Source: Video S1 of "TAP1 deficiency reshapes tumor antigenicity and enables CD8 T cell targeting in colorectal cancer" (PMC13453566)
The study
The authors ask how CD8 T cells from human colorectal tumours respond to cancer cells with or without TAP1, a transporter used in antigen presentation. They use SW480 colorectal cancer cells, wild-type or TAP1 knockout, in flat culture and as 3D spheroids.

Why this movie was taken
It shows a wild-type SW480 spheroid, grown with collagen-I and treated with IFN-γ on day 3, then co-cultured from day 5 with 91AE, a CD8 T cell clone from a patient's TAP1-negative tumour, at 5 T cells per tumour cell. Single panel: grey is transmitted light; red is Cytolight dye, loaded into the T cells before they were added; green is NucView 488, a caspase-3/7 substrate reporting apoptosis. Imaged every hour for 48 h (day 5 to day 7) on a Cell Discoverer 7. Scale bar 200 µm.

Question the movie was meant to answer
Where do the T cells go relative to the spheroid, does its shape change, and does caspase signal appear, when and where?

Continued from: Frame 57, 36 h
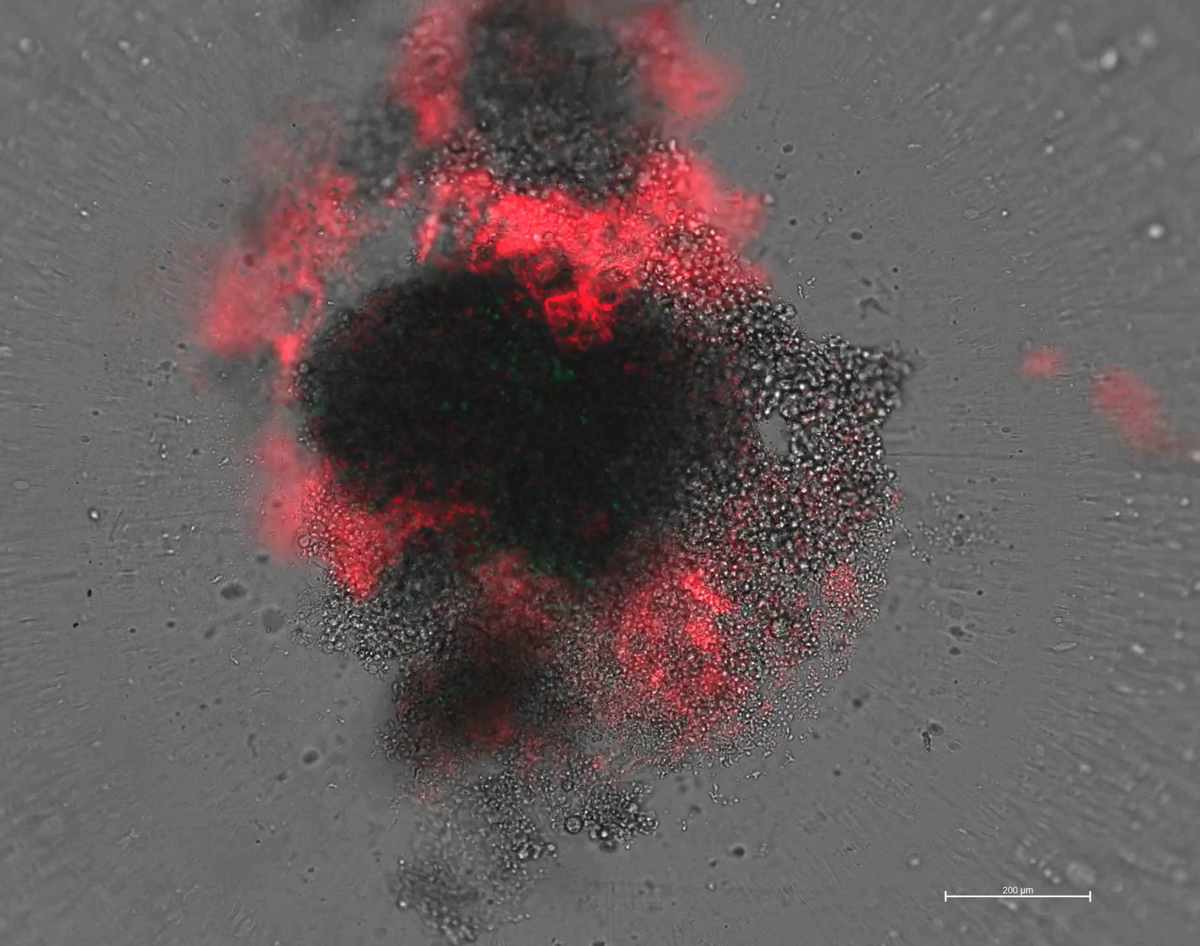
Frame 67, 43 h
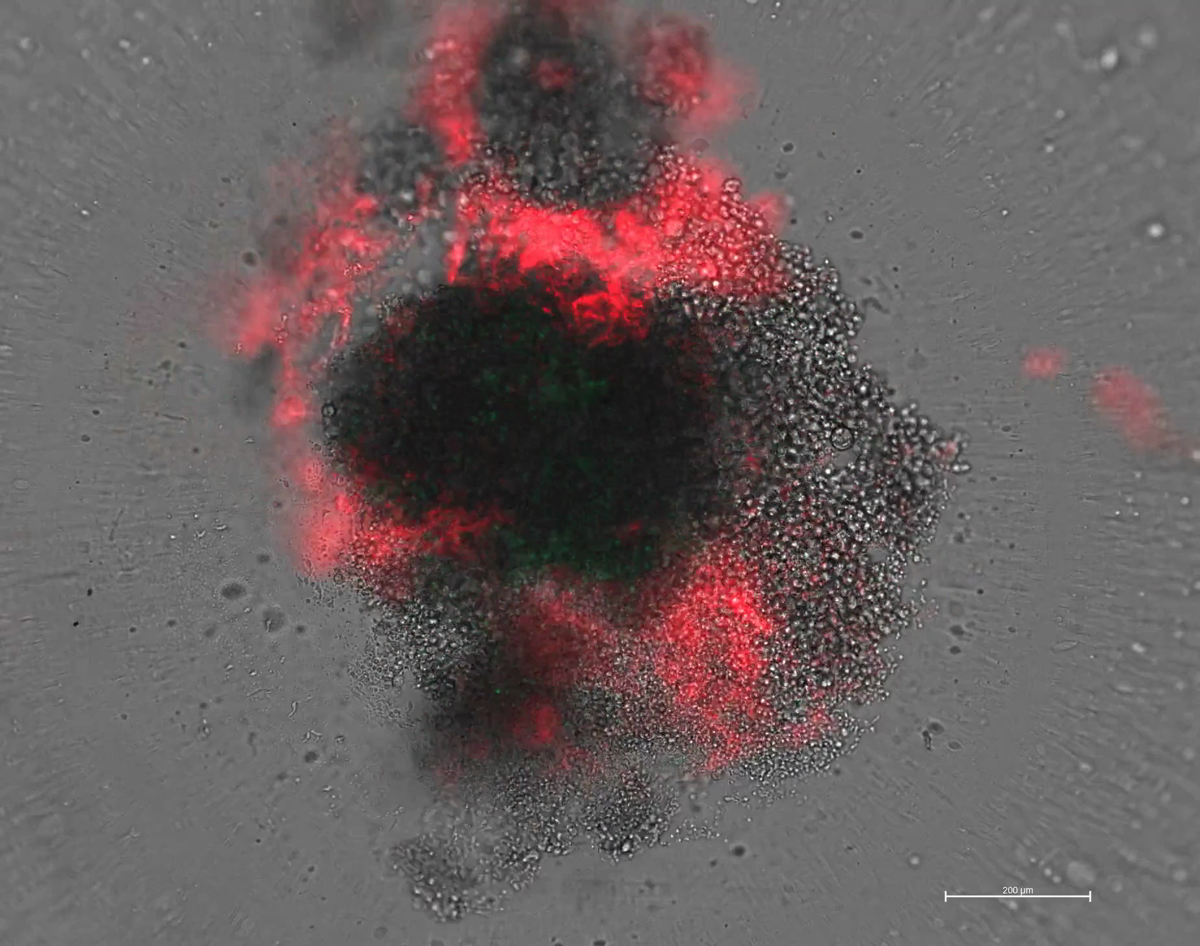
The caspase-3/7 response is strengthening: the share of the core with NucView roughly triples, from about 4 to 12%, and distinct points rise from about 37 to 53. Focus is no sharper and the background hardly changes, so more cells are probably becoming apoptotic. The growth centres on the two existing sites, beyond the Cytolight wedge and along the core margin opposite the smaller mass. By 43 h, signal covers about a fifth of the outer core lying within 60 µm of T cells, but almost none of the margin facing the unlabelled fringe. That places death mainly where T cells are attached, through contact, secreted factors or unseen cells, although poorer local conditions at those margins could give the same map. The wedge gets no closer to its patch, so visible T cell advance is not the cause.

The assembly still rocks, turning and partly reversing, while the distant T cells shift by only about 50 µm or less at a time, so the drive is probably mostly local. The hole in the rounded-cell fringe closes by 38 h. The fringe itself spreads farther out, probably through loosening of weakly adherent cells, although flattening or turning could contribute. The dense core persists.

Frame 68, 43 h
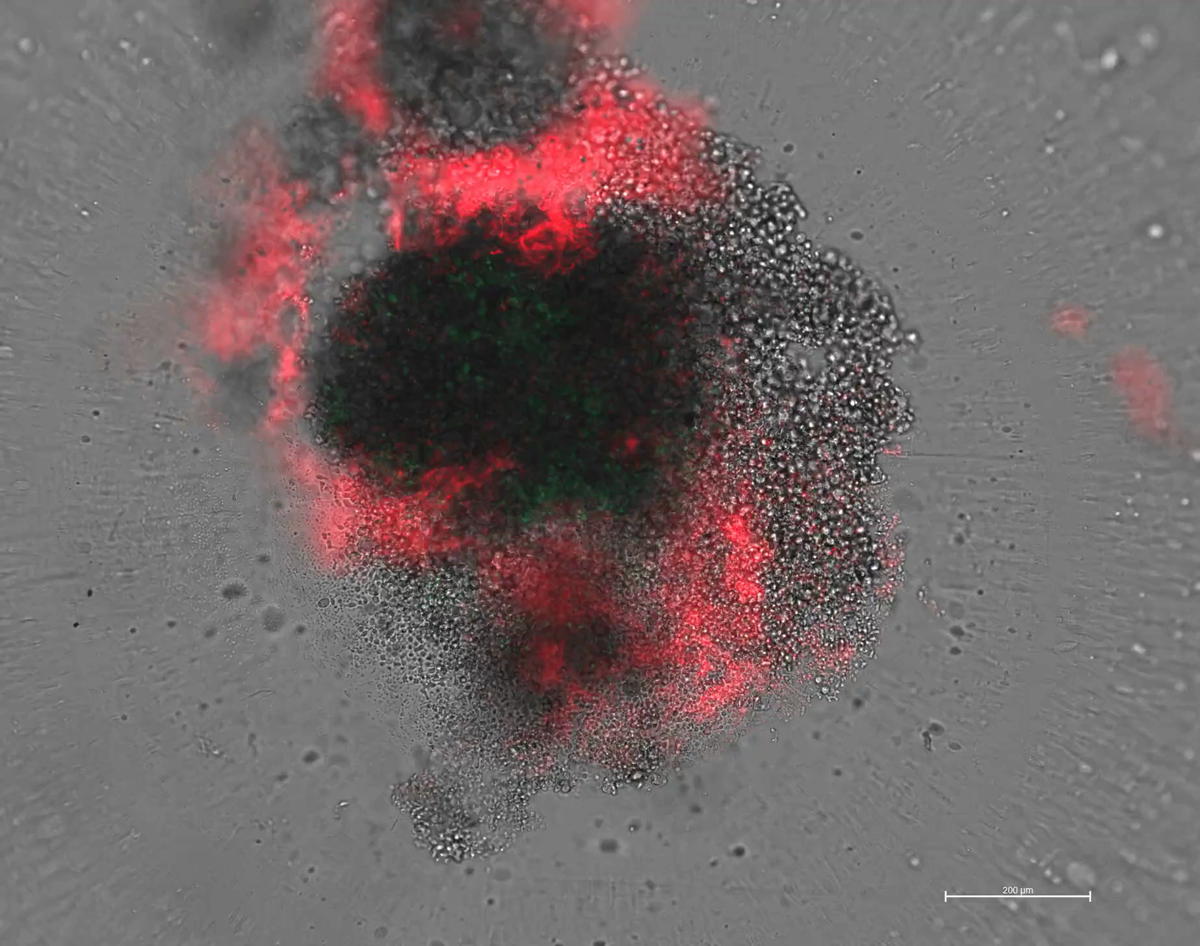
The dying cells now resolve as a scattered population rather than one spreading patch. The NucView haze beyond the Cytolight wedge sharpens into many separate points, with more across the core and toward its flanks, and the broader signal at the margin opposite the smaller mass persists. The share of the core with signal rises from about 12 to 19% within the hour. The wedge's mesh sharpens too, so part of this is refocusing, on top of a gradual accumulation of caspase-3/7-active cells. The signal stays strongest in the half of the core nearest T cells, and the margin facing the unlabelled fringe is almost dark. Many new points, however, lie deep over the core, mostly without Cytolight. Local killing by 91AE and spontaneous death inside the spheroid therefore both remain possible.

The assembly turns again, by about 12°, with the wedge, the lower T cell strip and a small Cytolight spot keeping their spacing, so the T cells are carried, not invading. The distant T cells shift by up to about 70 µm in a broadly matching direction, so the driving force is not purely local. A small hole opens in the rounded-cell fringe, probably through shear, while the dense core stays intact.

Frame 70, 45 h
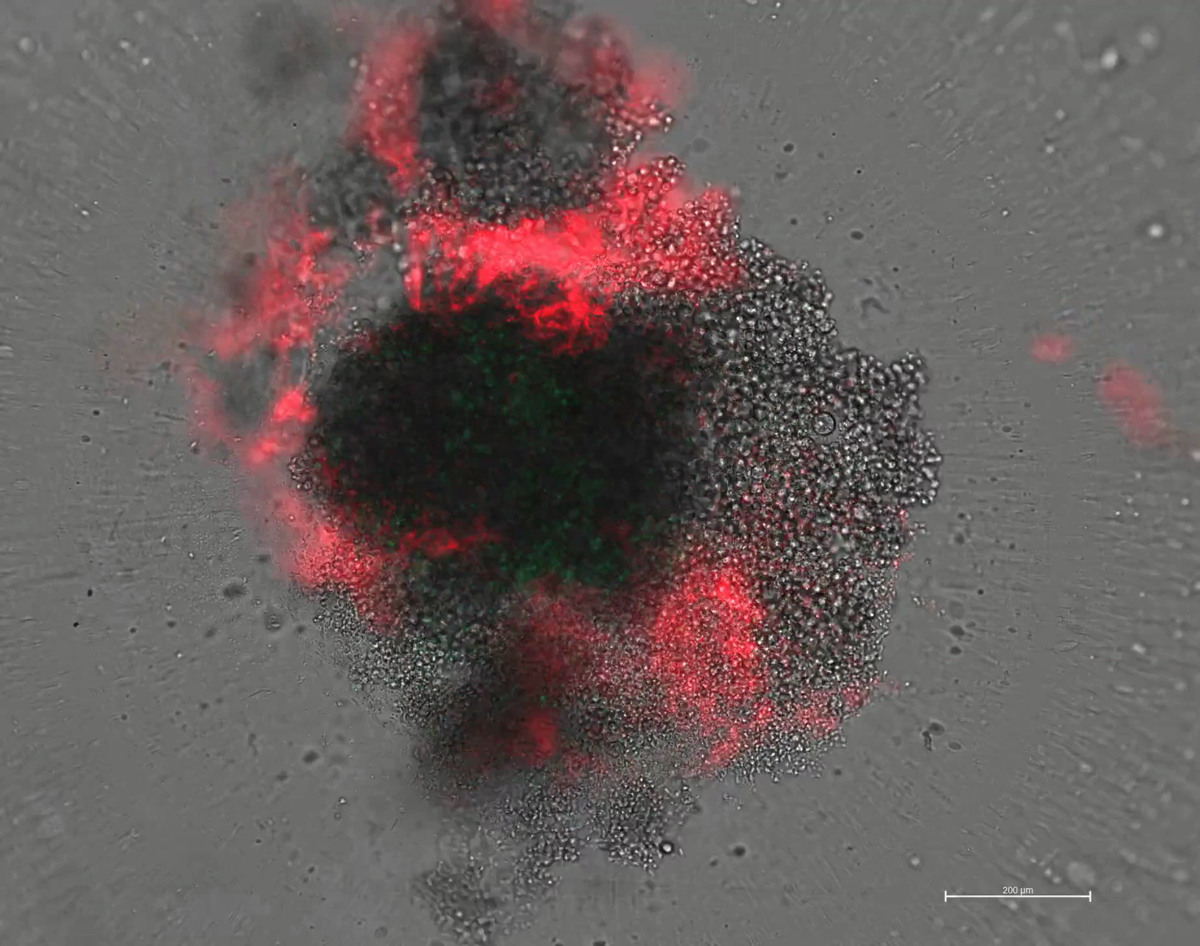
Caspase-3/7 activity neither spreads nor strengthens visibly over these two hours, and T cell entry is still not evident. The scattered NucView points beyond the Cytolight wedge, and the signal at the margin opposite the smaller mass, move with the spheroid and look slightly dimmer, with no new cluster. Any further accumulation of dying cells is therefore slow or hidden by the dense tissue; the dimming is probably defocus rather than recovery.

The spheroid, smaller mass and attached T cells are carried about 80-110 µm together, and the core turns by about 10°. The wedge keeps its mesh and its place on the margin, so these T cells remain passengers. The distant T cells move only about 25-50 µm, roughly along the same turn, again fitting medium or gel movement.

The small hole in the rounded-cell fringe has closed, so it was a reversible opening between weakly adherent cells. The T cells beside the smaller mass part into lobes, probably through shear or tilting, while the core stays dense.

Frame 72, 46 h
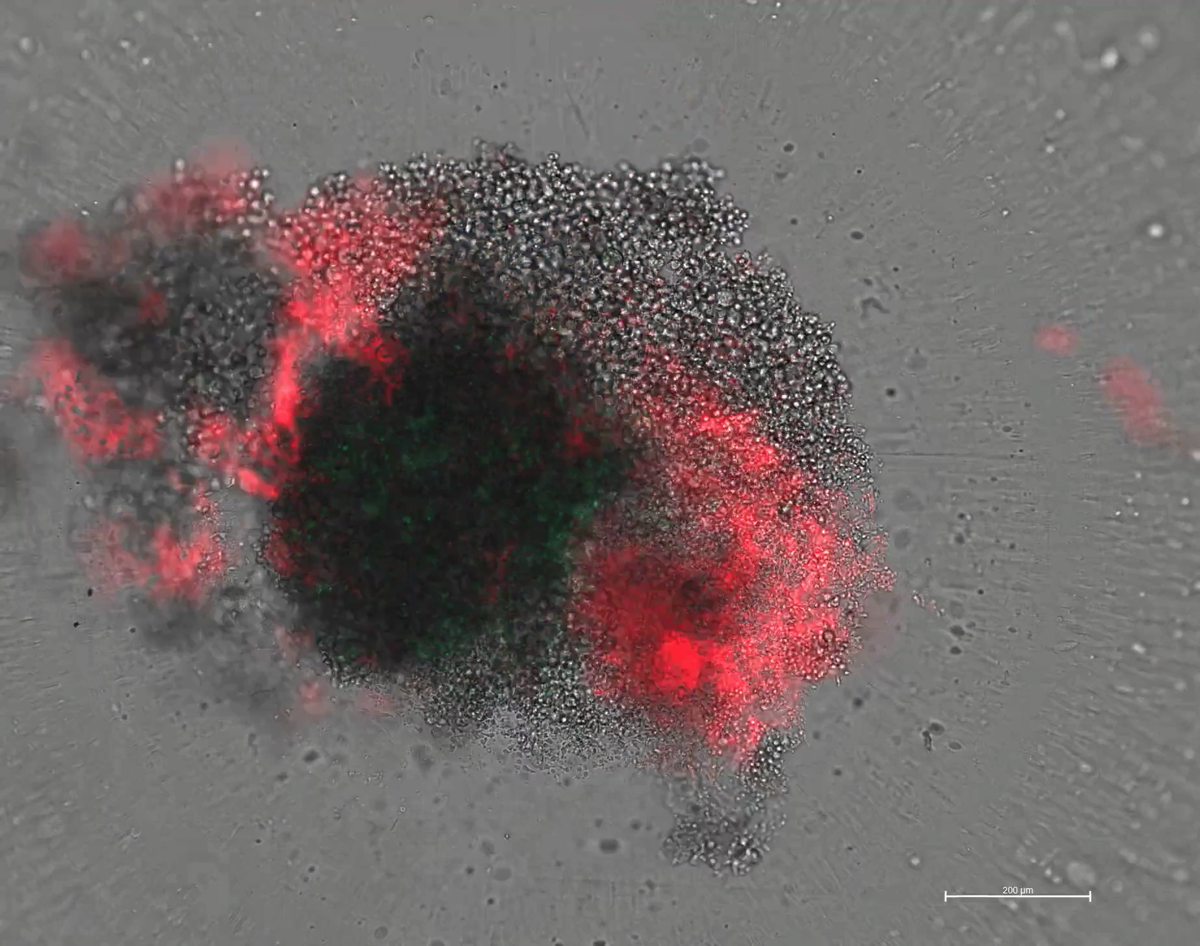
The tumour and its attached T cells make one of their largest turns yet, about 55-60° in the last hour, with no new wave of death or T cell entry. The smaller mass swings over 500 µm, the spheroid shifts about 120 µm, and the trailing rounded cells sweep the opposite way. The distant T cells barely move, so the drive is probably local, such as slippage or release from the gel, though T cell pulling is not excluded.

The scattered NucView points and the signal along the core margin turn with the spheroid and grow no stronger, so they are probably the same caspase-3/7-active cells held in or on it. The Cytolight wedge turns too, dimmer and narrower but without advancing; T cells have probably tilted out of focus. The separate T cell lobes opposite the smaller mass crowd into one bright, overlapping bank, again more like stacking than recruitment. The core changes outline but stays dense, with its rounded-cell fringe attached.

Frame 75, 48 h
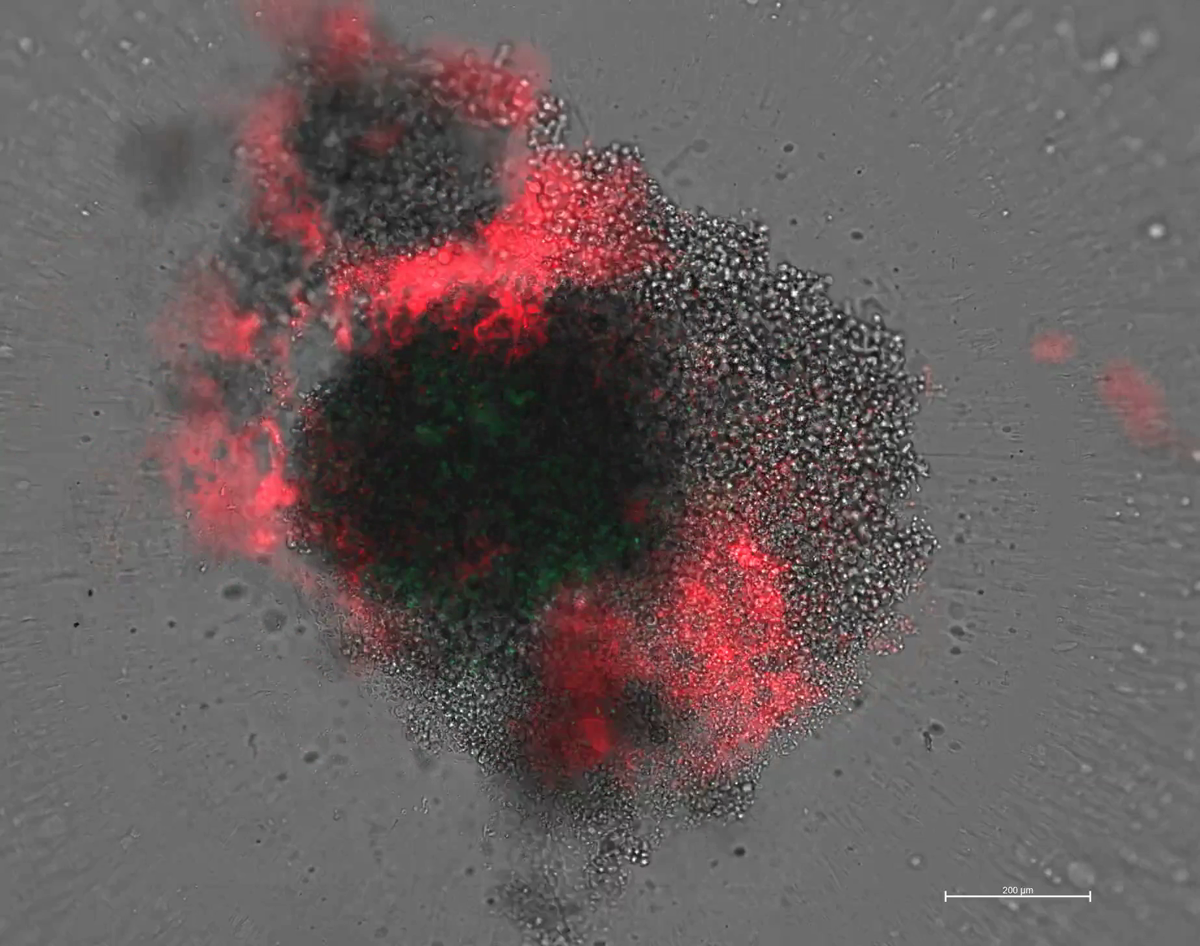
The tumour and its T cells make another large turn in the last hour, about 40°, and the 48 h co-culture ends without clear T cell entry, spheroid-wide apoptosis or break-up. The smaller mass swings nearly 400 µm, the core about 75-100 µm, and the trailing rounded cells sweep the opposite way. The distant T cells hardly move, again favouring a local drive such as gel slippage.

The scattered NucView points and margin signal turn with the core. They cover about a fifth of it and change little in extent, so these are probably mostly the same caspase-3/7-active cells. T cells between the two masses sharpen into a mesh by 47 h, then close into a bright band as the masses turn. They may interleave with marginal tumour cells, but the band stops at the core's edge. The bank opposite splits again into lobes, supporting stacking over recruitment at 46 h.

91AE therefore stays mainly peripheral, and the late, partial death lies mostly near T cell-bearing margins without being assignable to its killing. In the companion TAP1-knockout movie, NucView fills almost the whole spheroid within about 14 h, so these TAP1-competent cells are comparatively spared. A T cell-free control would still be needed; hidden death remains possible.

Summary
A CD8 T cell kills a tumour cell when its receptor recognises peptide on HLA class I; granzymes then activate caspase-3/7, which NucView reports. Here 91AE, from a TAP1-negative tumour, met TAP1-competent, IFN-γ-treated SW480 cells. At 0 h the T cells were already clumped against the flanks of a dense spheroid about 500 µm across. They packed into aggregates by 5-8 h and stayed mainly peripheral to 48 h, with a wedge and bands overlapping the tumour margin. Spheroid, smaller tumour mass and attached T cells moved as one linked assembly, turning repeatedly, with the largest turns at 22-23, 27-34 and 46-48 h. The first NucView-positive cell appeared at 7 h beside the smaller mass and was clear again at about 14-15 h; signal over the main spheroid was first clear at 19 h. It covered about 2.5% of the core at 30 h, 4% at 36 h, 12% at 43 h and about 20% from 44 to 48 h. A fringe of unlabelled rounded cells broadened, while the dense core persisted.

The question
The movie answers much of it. T cell location is clear at the margin: they gather around the spheroid and over its edges (0, 17, 48 h), and almost no Cytolight is resolved more than 100 µm inside the core outline, although a single view through opaque tissue cannot separate surface from interior. The core's outline rounds from about 550 by 340 to 570 by 430 µm by 17 h, partly through turning, then stays similar without breaking up; the surrounding fringe clearly spreads (27, 36, 48 h). Caspase signal over the spheroid appears around 19 h near the T cell wedge, possibly uncovered by refocusing, then as points over the core and the margin near the large aggregate. Its rise after 30 h happens at steady focus and background, so most of it is real. In the companion TAP1-knockout movie, signal covers about a quarter of the spheroid at the start, most of it by 6 h and virtually all by 14 h, and ends many times brighter if both are displayed alike. T cells selective for TAP-deficient tumour cells are known (PMC8783882), and a TAP1-dependent difference in recognition would fit, but one spheroid of each kind and no T cell-free movie here leave the cause open.

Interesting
First, NucView is regional. At 43 h it covers about a fifth of the outer core within 60 µm of T cells and almost none of the margin facing the unlabelled fringe, yet the wedge stays about 40-65 µm from its patch and never advances. This could be contact killing by hidden T cells, secreted factors such as IFN-γ, or unrelated stress at those margins. I am moderately sure of the pattern, not the cause. T cell-free spheroids, perforin or HLA class I blockade, and cleared 3D imaging would test it.

Second, the unlabelled rounded-cell fringe spreads roughly 300 µm from the core by 48 h. Its cells look about 14-15 µm across, close to SW480 rim cells and larger than the roughly 10 µm T cells in the distant cluster, which favours loosened SW480 cells; enlarged T cells with little dye remain possible. I am confident that it spreads, less so of its identity. EpCAM, CD8 and E-cadherin staining and T cell-free controls would help.

Third, T cells form a mesh around unlabelled cells at the margin (27, 36 h) and turn rigidly with the tumour (27-30 h), so they are anchored to it. They may be interleaving with tumour cells, or overlapping in depth; I have low to moderate confidence. Confocal imaging with labelled tumour cells, plus LFA-1 or ICAM-1 blockade, would distinguish adhesion from overlap.

